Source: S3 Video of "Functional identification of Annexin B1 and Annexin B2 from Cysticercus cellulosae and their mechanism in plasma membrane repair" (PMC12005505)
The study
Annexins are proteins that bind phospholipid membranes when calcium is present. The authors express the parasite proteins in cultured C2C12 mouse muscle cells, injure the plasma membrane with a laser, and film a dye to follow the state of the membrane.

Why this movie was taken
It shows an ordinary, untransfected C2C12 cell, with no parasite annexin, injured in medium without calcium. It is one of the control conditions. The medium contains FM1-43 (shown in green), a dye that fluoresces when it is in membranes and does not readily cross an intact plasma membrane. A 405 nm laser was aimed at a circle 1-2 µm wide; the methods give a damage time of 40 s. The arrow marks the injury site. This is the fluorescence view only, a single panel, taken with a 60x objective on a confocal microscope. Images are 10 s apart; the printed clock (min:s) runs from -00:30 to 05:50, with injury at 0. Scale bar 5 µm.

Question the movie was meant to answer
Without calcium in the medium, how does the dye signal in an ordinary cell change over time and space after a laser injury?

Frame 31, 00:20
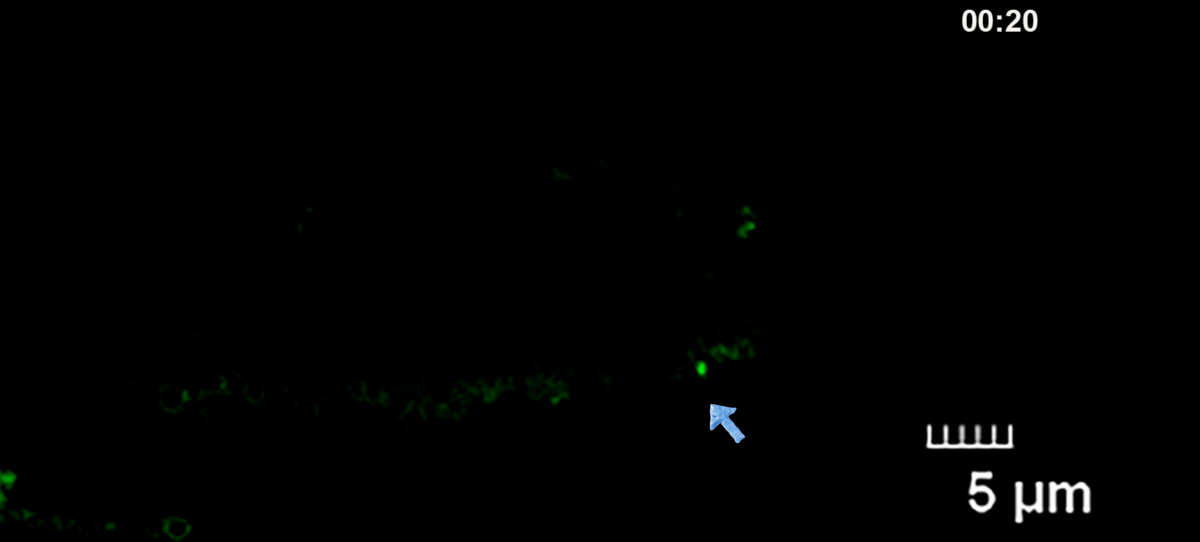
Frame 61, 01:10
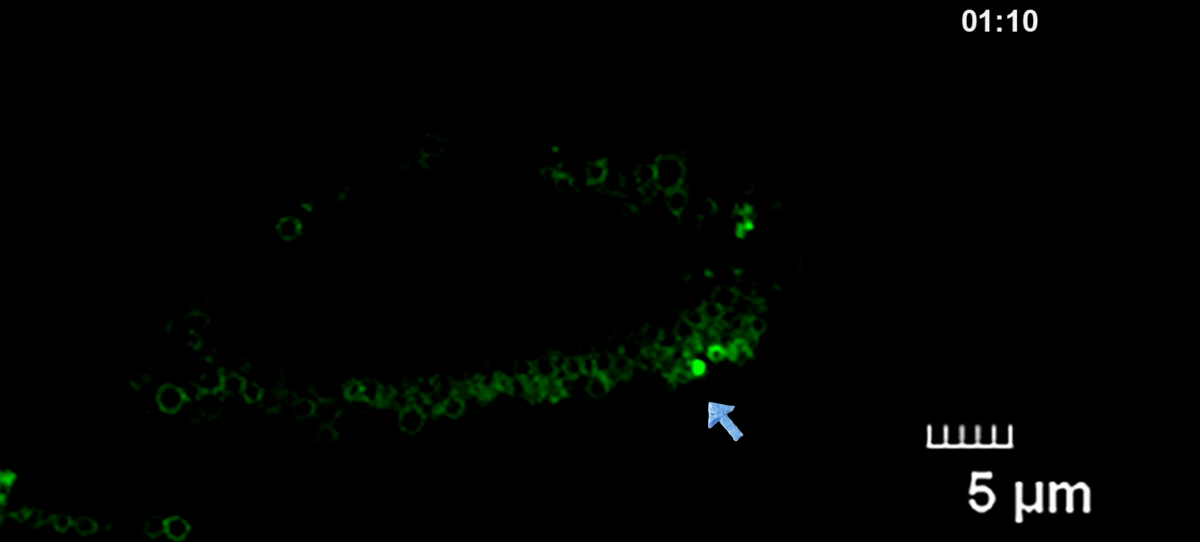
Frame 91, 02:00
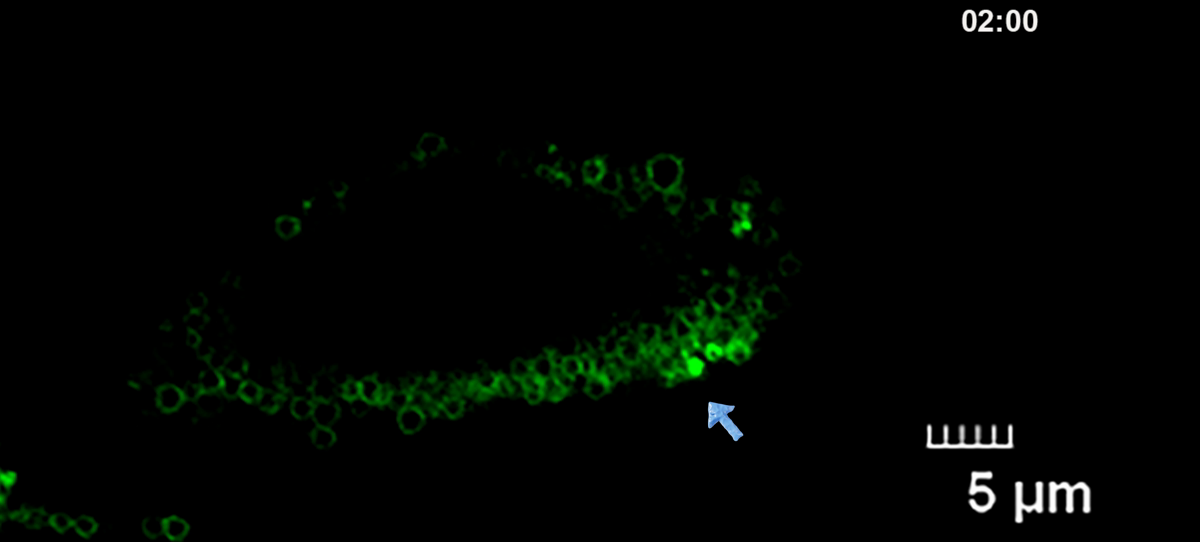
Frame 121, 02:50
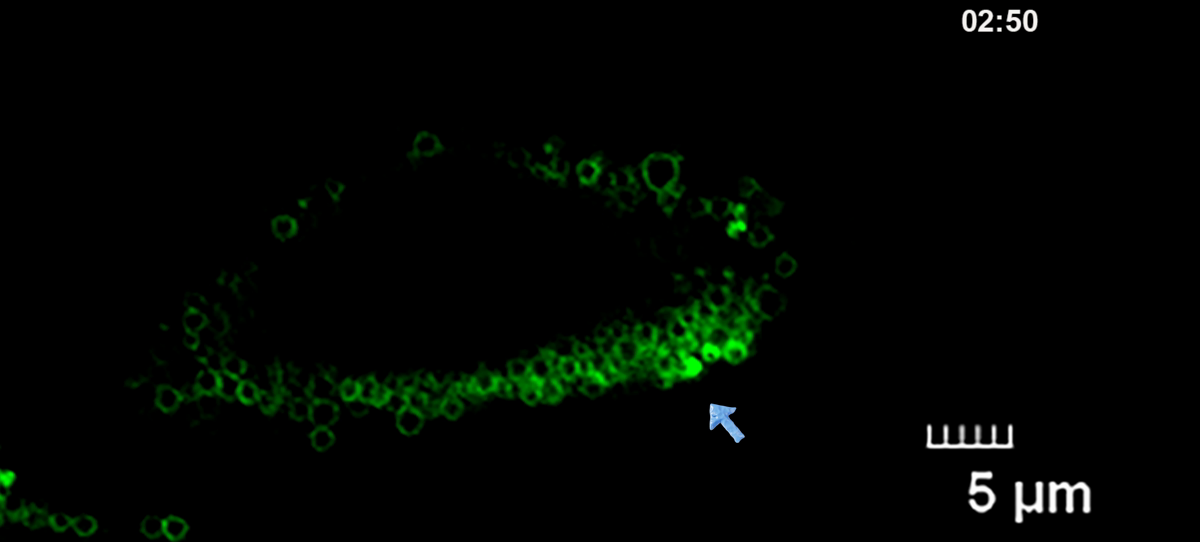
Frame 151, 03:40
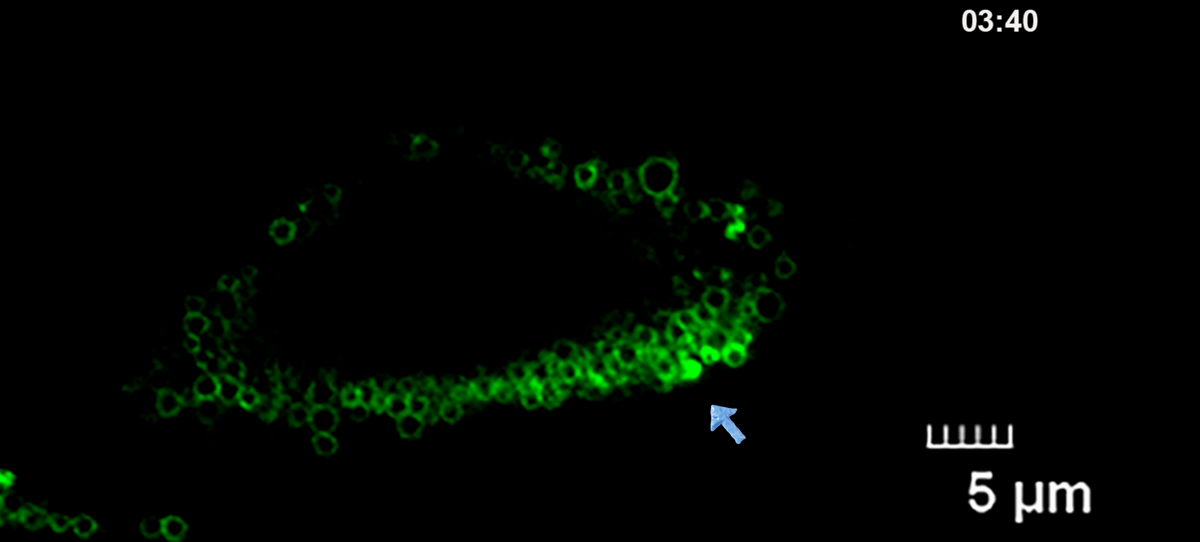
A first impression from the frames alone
An untargeted neighbour already has dye-labelled rings at 00:00 and keeps loading them. In the frames, the neighbour shows dark-centred rings like those of the wounded cell. They are visible at 00:00, when the section shifts, before the wounded cell has gained signal at its tear. They then brighten for minutes and level off. So this kind of ring can be reached by FM1-43 without a tear made here. Inference: the rings may be endocytic or surface-connected vacuoles, or cells in calcium-free medium may have slightly leaky membranes. A damage signal from the wounded cell is also possible but untested. Either way, total dye in this assay mixes wound entry with uptake that needs no wound, which would bias a calcium-free control upward.

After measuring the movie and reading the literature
Untargeted neighbour also loads dye after laser step
In one calcium-free movie, a cell beside the laser-wounded one also took up membrane dye into small round compartments; they were first seen labelled just after the laser step, and whether the laser, a focus shift or ordinary uptake caused this is untested.

The controls that would decide the cause are missing: no unlasered or sham-lasered calcium-free cell, no z-stack, no unclipped data, and one neighbour in one calcium-free movie. What follows is an observation with an open cause.

The observation holds. A second, vacuole-filled cell lies along the lower left edge, separated from the target by medium in this plane. Its compartments take up FM1-43: the isolated ring rises from 7 at 00:00 to about 30 by 170 s and levels off, the chain rises more slowly, and the medium stays at zero.

The start is more complicated than first described. The isolated ring is visible and sharp in bright field in all three pre-laser frames, yet dark in the dye channel (maximum 4 of 255), then 73 at 00:00. The wounded cell's far lower edge gains faint rings in that same frame, while the tear goes dark, which the authors call quenching. So 'before the wounded cell gains signal' holds for the tear only. This argues for a link with the laser step. But 5 of 10 neighbour tiles start later, and extrapolating the chain gives no sign of a hidden earlier start.

Three causes remain close. A laser-linked opening of this cell is my leading reading, at about 35%. A focus shift is about 28%: the target's bright-field image changes more at this step than over any later minute tested, although the neighbour's does not. Ordinary uptake is about 27%: visible signal in neighbour and target rises in the 20 s before the laser, and whole-field signal rises before the laser in 4 of 4 fluorescence movies, three of them with calcium. That also means a low-calcium leak is not needed. A connection out of view takes the rest.

The claimed bias is not shown. The neighbour is 5% of final field signal, excluding it raises field F/F0, and the paper measures single cells. What stands is that no unwounded cell is plotted.

Rings in a neighbour repeat in 0 of 3 other fluorescence movies. The one clear second cell, in S7/S8, stays mostly dark, but with calcium, annexin B2 and poor focus. The paper passages, figures 6 and 7 and supplements read do not mention the neighbour. FM1-43 entry without a wound is known in sensory neurons, also without calcium (PMC1779769). Decisive test: z-stacks of calcium-free fields with the laser on empty medium, and with no laser.

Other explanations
1. Focus or section shift reveals rings already labelled, followed by filling (about 28%). For: bright-field correlation across -10 to 00:00 falls to 0.73 in the target and right side, below their own 60-s-lag values (0.86-0.90; 0.79-0.82); in the target, pre-laser and 00:00 signals lie at different places; a neighbour clump labelled before also jumps, 12.2k to 17.5k. Against: in the neighbour correlation falls only to 0.89 (60-s lag 0.88-0.90), and ring sharpness is unchanged. Bright field has a thicker section, so this does not exclude it.
2. Ordinary uptake or leak in calcium-free medium, the first reader's reading (about 27%). For: neighbour clump labelled before the laser and rising (9.9k to 12.2k in 20 s, though 13.2k between); target rises 17% in 20 s and whole-field signal rises before the laser in 4 of 4 movies; staggered ring onsets; clipping could hide slow early filling. Against: the isolated ring goes 0.05, 0.03, 0.00 and then 6.98. The rises with calcium show it need not be a low-calcium effect.
3. The neighbour joins the wounded cell outside the field or plane (about 10%). For: ends come close at the frame edge. Against: medium separates them in view; neighbour ring brighter at 00:00 than the wounded cell's far end (6.98 against 0.33).
4. Display gain change alone: disfavoured, since target dims while neighbour brightens in one frame.

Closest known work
Nearest opened: PMC1779769 (in part): FM1-43 enters unwounded sensory neurons through mechanosensitive channels, also in calcium-free solution, and calcium removal strengthens its channel block. Same: dye entry without a tear. Differs: neurons, mechanical stimulation, cytoplasmic label. Left as new: vacuole rings in one untargeted C2C12 cell beside a laser-wounded one, cause unknown.
PMC7432481 (opened in part): myoblast FM1-43 laser assay, 10 ms pulse, 2 mM calcium; no uninjured-neighbour curve in the passages read.
PMC5964096 (abstract only): laser-porated Dictyostelium does not close wounds without calcium; targeted cells only.
PMC6230929 (abstract only): photo-oxidation permeabilises yeast plasma membrane.
The cited Sønder protocol was not found by search and not opened.

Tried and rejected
Upward bias of the published curve: in this movie the neighbour is 5% of final field signal, and removing it moves field F/F0 from 29.9 to 32.0; the paper measures whole cells. At 00:00 the neighbour is 65% of field signal. Hidden endocytosis in the target itself was not separable.
Hidden 40 s exposure from back-fits: one ring agrees, the chain does not; not kept as evidence.
Dimming at 0 s as purely local bleaching: distant signals also fall (S1 clump 443 to 129; S7 particle 239 to 32, later 410), so wide bleaching, focus or gain may contribute.
S7 as a clean negative: calcium, annexin B2 and a partly out-of-focus second cell.
First boxes for the tear and lower edge were misplaced or held the arrow and were replaced; tile x=700 in a check is contaminated and unused.

